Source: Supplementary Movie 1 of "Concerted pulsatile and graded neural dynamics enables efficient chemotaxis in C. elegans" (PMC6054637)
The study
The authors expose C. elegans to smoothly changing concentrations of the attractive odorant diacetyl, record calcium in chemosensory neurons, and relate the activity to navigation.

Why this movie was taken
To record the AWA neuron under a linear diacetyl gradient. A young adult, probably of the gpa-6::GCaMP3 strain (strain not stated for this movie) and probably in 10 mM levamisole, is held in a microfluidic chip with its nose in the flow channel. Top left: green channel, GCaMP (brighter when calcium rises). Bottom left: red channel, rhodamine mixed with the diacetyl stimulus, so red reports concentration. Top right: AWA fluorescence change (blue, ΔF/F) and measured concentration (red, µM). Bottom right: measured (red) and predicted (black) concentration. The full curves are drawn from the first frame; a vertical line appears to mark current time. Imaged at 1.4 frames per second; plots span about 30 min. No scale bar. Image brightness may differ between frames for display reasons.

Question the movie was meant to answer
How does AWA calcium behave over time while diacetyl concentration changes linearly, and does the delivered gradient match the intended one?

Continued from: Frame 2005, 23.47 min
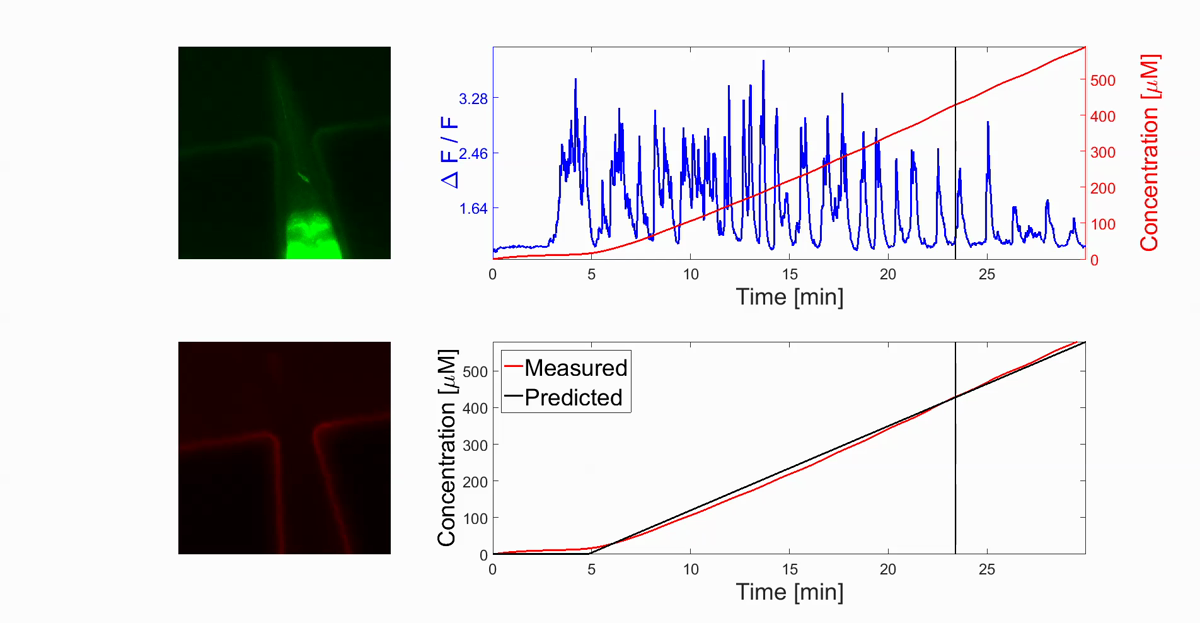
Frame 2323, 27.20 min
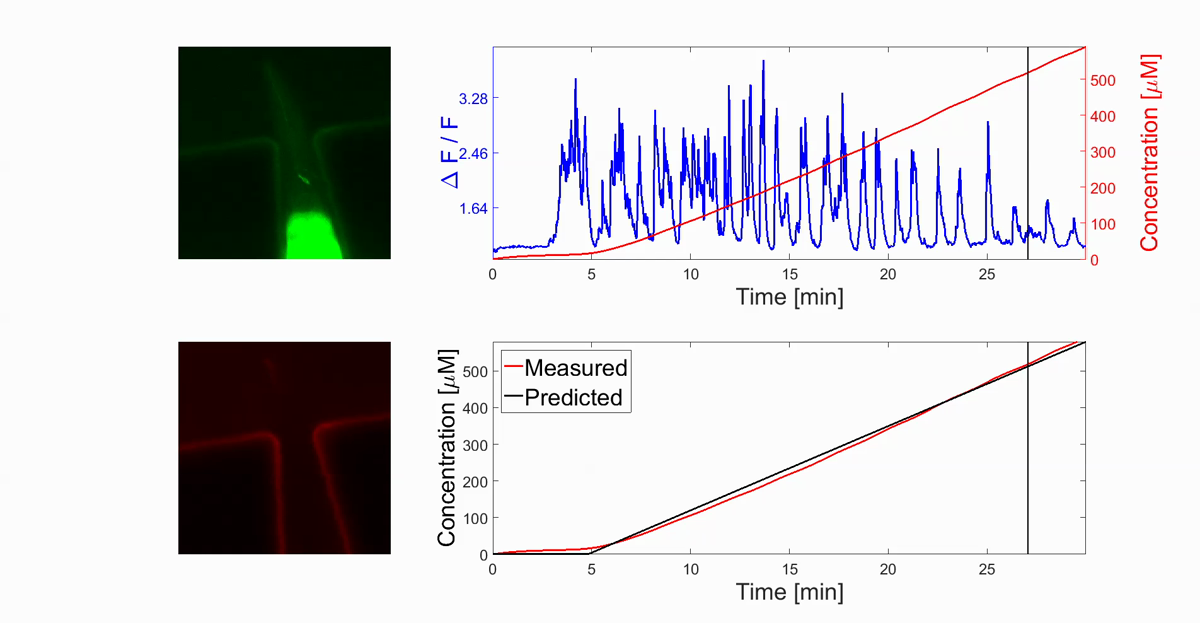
AWA is now losing its full-size pulses, leaving small, irregular calcium rises while odorant keeps increasing. After a pulse of about 2.2 near 23.6 min, it rests near baseline for about a minute and then fires abruptly to about 2.9 near 25 min. The next pulse, near 26.4 min, reaches only about 1.7, and calcium now flickers around 1.3.

The 25 min pulse shows that the cell and sensor could still give a strong response, so gradual bleaching cannot explain the sudden drop. The weak pulse follows almost as long a rest, so recovery time alone does not restore amplitude. Adapted or saturated odorant signalling probably often leaves AWA short of full regenerative calcium entry; fatigue or declining health is also possible.

Diacetyl rises smoothly from about 430 to 515 µM, slightly above the intended ramp, only about 5% per minute.

The gut brightens steadily until its banding is lost in display saturation by about 26 min and stays lost. The soma, far from saturation, follows the trace: strong at 25 min, weaker at 26.4 min, and back at its usual resting level between pulses. AWA's decline is therefore not a display effect.

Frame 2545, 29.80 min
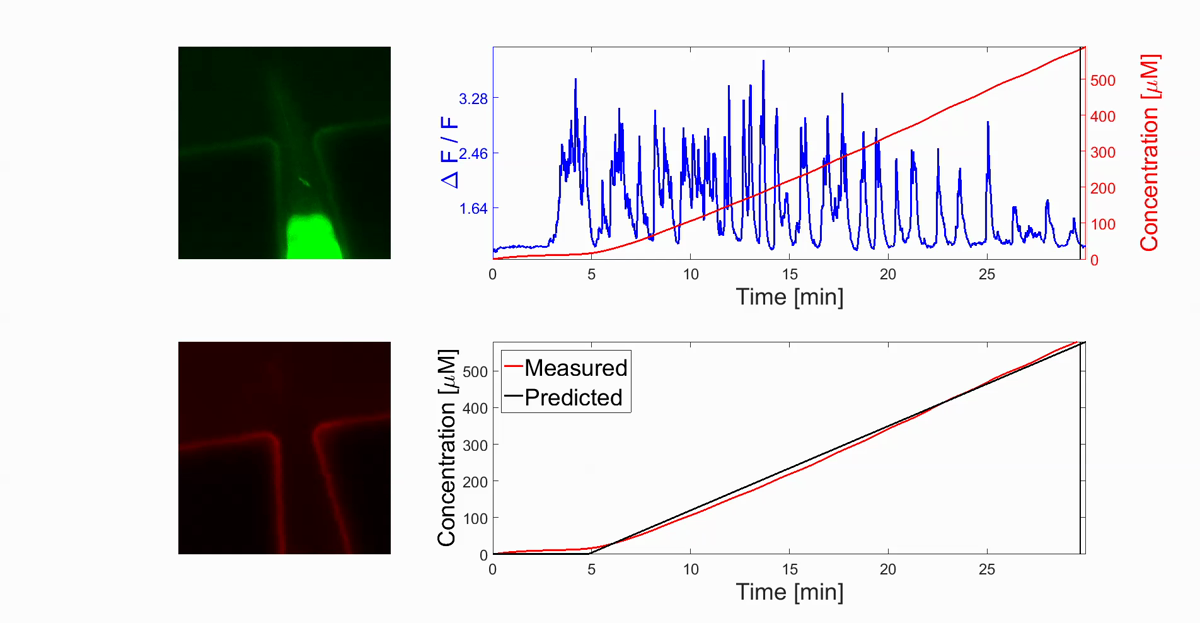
AWA finishes the ramp still pulsing, but weakly, and its calcium is back near its pre-stimulus level even though diacetyl is at its highest. After the flicker subsides, calcium peaks at about 1.75 near 28.0 min, resets, reaches only about 1.5 near 29.4 min and falls again. The soma remains visible but dim, and the process toward the nose is fainter.

The last three pulses are about 1.7 and 1.3 min apart, so a slow, irregular rhythm persists while its output shrinks. My earlier view that lower rate was the clearer change no longer holds. Each re-excitation probably now recruits less voltage-gated calcium entry, or fewer spikes.

Diacetyl climbs from about 515 to 585 µM, slightly above the intended line, so AWA does not encode absolute dose. Adaptation to a slowing fractional rise, now between 4 and 5% per minute, could explain the decline, but receptor saturation or time-dependent fatigue would look similar in this recording. In the paper's exponential-gradient movie, another worm's AWA goes nearly silent on a plateau and pulses more strongly again after 20 min as the ramp steepens, up to about 350 µM, which favours adaptation over simple fatigue.

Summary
Diacetyl, in earlier work, activates ODR-10 on AWA's cilia, opening TRPV channels and recruiting voltage-gated calcium channels such as EGL-19. Calcium entry brightens GCaMP. AWA was quiet until nearly 3 min, then began a sustained, fluctuating episode before the programmed ramp, while measured diacetyl was about 12 µM. This collapsed near 5 min without any odorant fall. As the ramp rose, AWA fired repeated pulses, crowded at 9.5 to 11 min and more discrete from 12 min, with the tallest near 13.7 min. From about 20 min pulses were sparser, with near-complete resets. An abrupt pulse at 25 min reached about 2.9, but later ones stayed below 1.8, and calcium ended near baseline at about 585 µM. Time spent clearly above baseline fell from about nine tenths at 6 to 12 min to about a quarter at the end. A plausible mechanism is steady odorant drive exciting a regenerative calcium response, with channel inactivation, potassium currents and calcium removal ending each pulse, and slower adaptation weakening output. Voltage, channels and adaptation were not measured.

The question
The movie partly answers it. Calcium behaviour is clear in this animal: AWA pulses repeatedly, then declines, while concentration rises smoothly, and the soma's own brightness follows the plotted trace closely. AWA therefore does not report absolute concentration. Delivery matches the intended ramp well: it runs up to about 17 µM below it from 6 to 22 min and up to about 10 µM above it after 23 min. The exception is a premature rise before 5 min, overlapping the first response. One neuron and one ramp cannot separate rate sensing from saturation, fatigue or spontaneous rhythm, but the paper's other movies, each of another worm, help. Under an exponential gradient AWA falls nearly silent on a plateau near 70 to 85 µM and pulses more strongly again as the ramp steepens to about 350 µM. Under a sigmoidal one it loses its large pulses as the rise slows. An unanesthetized worm also pulses and weakens on a ramp reaching only about 35 µM. Together these favour adaptation to the rate of rise over simple fatigue or an anesthetic effect, and show that weakening does not require high doses.

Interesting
First, AWA activates before the programmed ramp, after nearly 3 min of exposure to slowly rising, low-level odorant. In the three other gradient movies the first response also comes at low measured odorant, below about 10 µM, so great sensitivity is plausible; the long silence here could be delayed integration to threshold, an early dye signal that overstates odorant, or spontaneous firing. I am confident of the timing, not the cause. Test it with leak-free buffer, held low doses and *odr-10* mutants.

Second, the 25 min pulse is strong amid declining activity, so AWA's calcium machinery and the sensor still worked, and weak pulses may reflect variable recruitment of regenerative entry. Confidence is moderate, since it is one event. Test it with voltage recording, a late odorant step, or optogenetic AWA activation.

Third, the probable gut brightens steadily from the start, more than doubling before it saturates near 26 min, while the chip background and AWA's resting brightness stay constant. This is therefore not display scaling. The rise begins before rhodamine is appreciable, and the gut also brightens in the exponential movie while dye is nearly level, so dye bleed-through is not the main cause. It might be light-induced autofluorescence, since blue light can change gut-granule fluorescence, although the reported flashes are brief [PMC12610399]; intestinal stress or reporter signal are also possible. Confidence in the rise is high, in its cause low; test with non-GCaMP worms, lower light and odorant-free runs.

